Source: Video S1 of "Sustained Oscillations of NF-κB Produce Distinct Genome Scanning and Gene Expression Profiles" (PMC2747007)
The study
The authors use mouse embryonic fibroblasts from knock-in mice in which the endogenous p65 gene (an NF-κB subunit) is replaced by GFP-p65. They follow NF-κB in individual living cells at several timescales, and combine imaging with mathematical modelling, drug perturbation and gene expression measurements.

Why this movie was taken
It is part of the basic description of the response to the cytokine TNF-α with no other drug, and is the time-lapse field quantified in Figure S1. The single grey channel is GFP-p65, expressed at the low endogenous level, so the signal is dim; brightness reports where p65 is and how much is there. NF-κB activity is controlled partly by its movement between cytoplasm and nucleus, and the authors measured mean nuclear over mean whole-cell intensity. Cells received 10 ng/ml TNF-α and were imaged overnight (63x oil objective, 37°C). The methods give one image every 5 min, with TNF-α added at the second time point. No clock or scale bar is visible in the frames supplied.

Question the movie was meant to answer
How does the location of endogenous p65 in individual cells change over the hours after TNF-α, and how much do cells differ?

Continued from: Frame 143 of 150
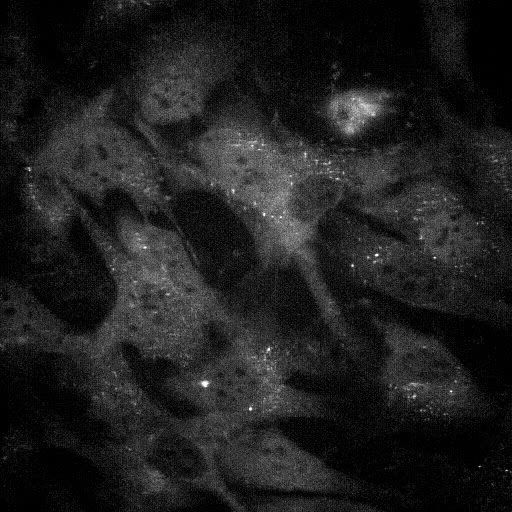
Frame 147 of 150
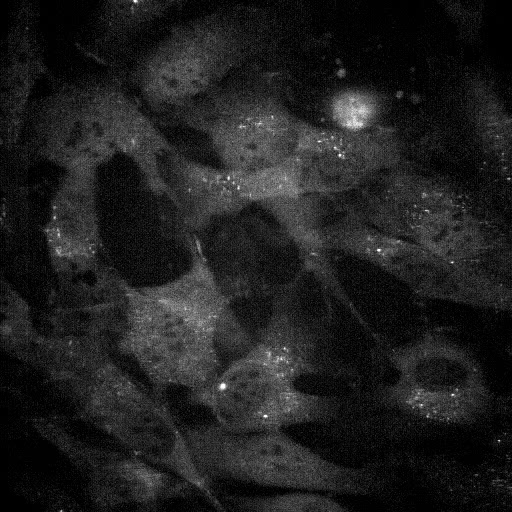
Just past twelve hours into TNF-α, p65 is leaving one nucleus as it fills another. The rounded cell at lower right exports it: its nucleus barely contrasts with the cytoplasm at frame 143, becomes a clear dim oval by 145 and is sharply p65-poor by 147. About 20 minutes for this step suggests that new IκBα has reached an effective level quickly. The cell below centre may be starting export too, its whole nucleus now slightly dimmer than the cytoplasm. The granule-rich cell continues the refilling noted at 143, its nucleus almost matching the cytoplasm by 146–147, while its left-hand neighbour still shows only nucleoli.

The cell left of centre pulls in its upper lobe, where a faintly p65-poor nucleus appears at 145–146. By 147 the lobe has merged into the compact body, probably a separate cell sliding onto its neighbour, so that nucleus can no longer be scored.

The collapsed body rounds into a smooth ball with detached fragments, further favouring death.

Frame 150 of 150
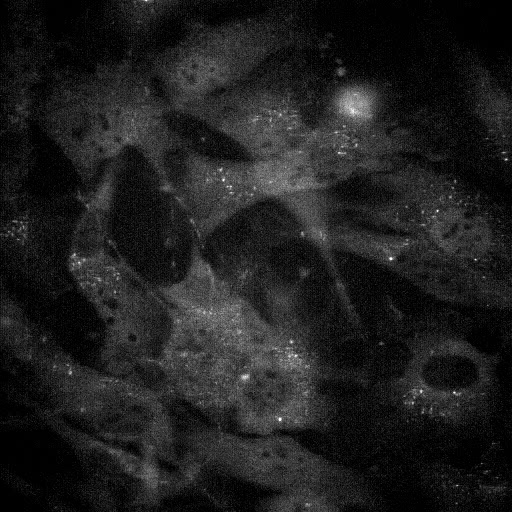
At the end of the movie, over twelve hours into TNF-α, the fibroblasts are still running the p65 loop on separate schedules. The rounded lower-right cell completes the export seen at frame 147: its nucleus darkens further through 148–150 into a sharp oval ringed by p65-rich cytoplasm, as expected if new IκBα is still accumulating. The granule-rich cell finishes the opposite step. Its nuclear outline fades until only nucleoli stand out, about 40 minutes after refilling began, slower than the abrupt early re-entries. The broad cell adjoining it on the left still shows only nucleoli as it spreads against it, closing the gap between them.

The left-edge cells lengthen and flatten, and a faintly p65-poor nucleus above the granules becomes discernible again. The collapsed body has not re-spread in about 85 minutes, so it is probably dead.

Overall, a nearly synchronous first entry gave way to repeated entries differing in timing, depth and duration, with no shared steady state, probably because each cell's IκBα feedback sets its own pace.

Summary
At rest, IκB holds p65 in the cytoplasm (frame 1). From other work, TNF-α activates IKK, which destroys IκBα and frees p65 to enter the nucleus; p65 then induces new IκBα, which exports it. The movie shows only the movement of p65, so the IκBα and IKK steps are inferred.

Taking 5 min per frame and TNF-α at frame 2, nuclei begin filling at about 15 min, exceed the cytoplasm by 25 min (frame 7) and peak near 35 min. Most cells have passed this peak by 100 min (frame 22). Several then cycle again: the lower-central cell peaks near frames 9, 30, 50 and 69, about every 100 min, refills at 92–93, empties by 112 and refills by about 119. The left-edge cell peaks near 10, 33 and 56, nearly two hours apart. Many later re-entries only equalise nucleus and cytoplasm, and timing drifts apart. From about 5 h, neighbours often move p65 in opposite directions. Some cells still switch at 12 h, while others stay near equal for hours. Meanwhile the cells migrate, contract and re-spread; one pair probably arises by division, and one cell probably dies.

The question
Endogenous p65 enters nearly all nuclei together, leaves, and in several cells re-enters repeatedly over 12 h. Cells differ little in the timing of the first entry (frames 5–9), more in its duration (many equalise at frames 18–28, while the left-edge cell never clearly empties before its second peak), and widely afterwards in timing, depth and persistence. At frame 97 the tapered cell has a sharply p65-poor nucleus while others show only nucleoli; frame 150 shows a similar mixture. A later study of GFP-p65 knock-in fibroblasts found peaks about 90 min apart, about 80% of cells oscillating at this TNF-α dose, and strong cell-to-cell differences (PMC3942427).

The movie answers the question partly. Early entry, re-entry and loss of synchrony are clear. Damping and the fraction of cells oscillating need measured ratios in many cells, because thickness, overlap and movement affect late scoring and cell identity. The movie cannot show what causes the differences.

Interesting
1. Touching cells can keep different regimes for hours. The broad central cell shows mainly nucleoli from about frame 87 to 150, over 5 h, apart from a shallow dip near 113, while the lower-central cell beside it empties and refills again. Import and export may balance in the first rather than stop. Moderately sure of the state, unsure of the mechanism. Test: block export with leptomycin B, or photobleach the nucleus and time its recovery.

2. The apparent sisters, formed by about frame 33, differ in timing by 50, are opposite by 65, and have exchanged states by 72. Unequal inheritance or random IκBα transcription could separate them. Moderately sure of the divergence, less of the lineage. Test: track many sister pairs with a nuclear marker and a live IκBα transcription reporter.

3. Violent shape change has different outcomes. One cell blebs at frame 97 and re-spreads by 107; another collapses at 133 and never re-spreads. Its p65 was not excluded beforehand, so failed nuclear entry is not an obvious cause. Recovery is fairly certain; death is probable. Test: add caspase and membrane-integrity reporters, with untreated, caspase-inhibited and ROCK-inhibited cells.

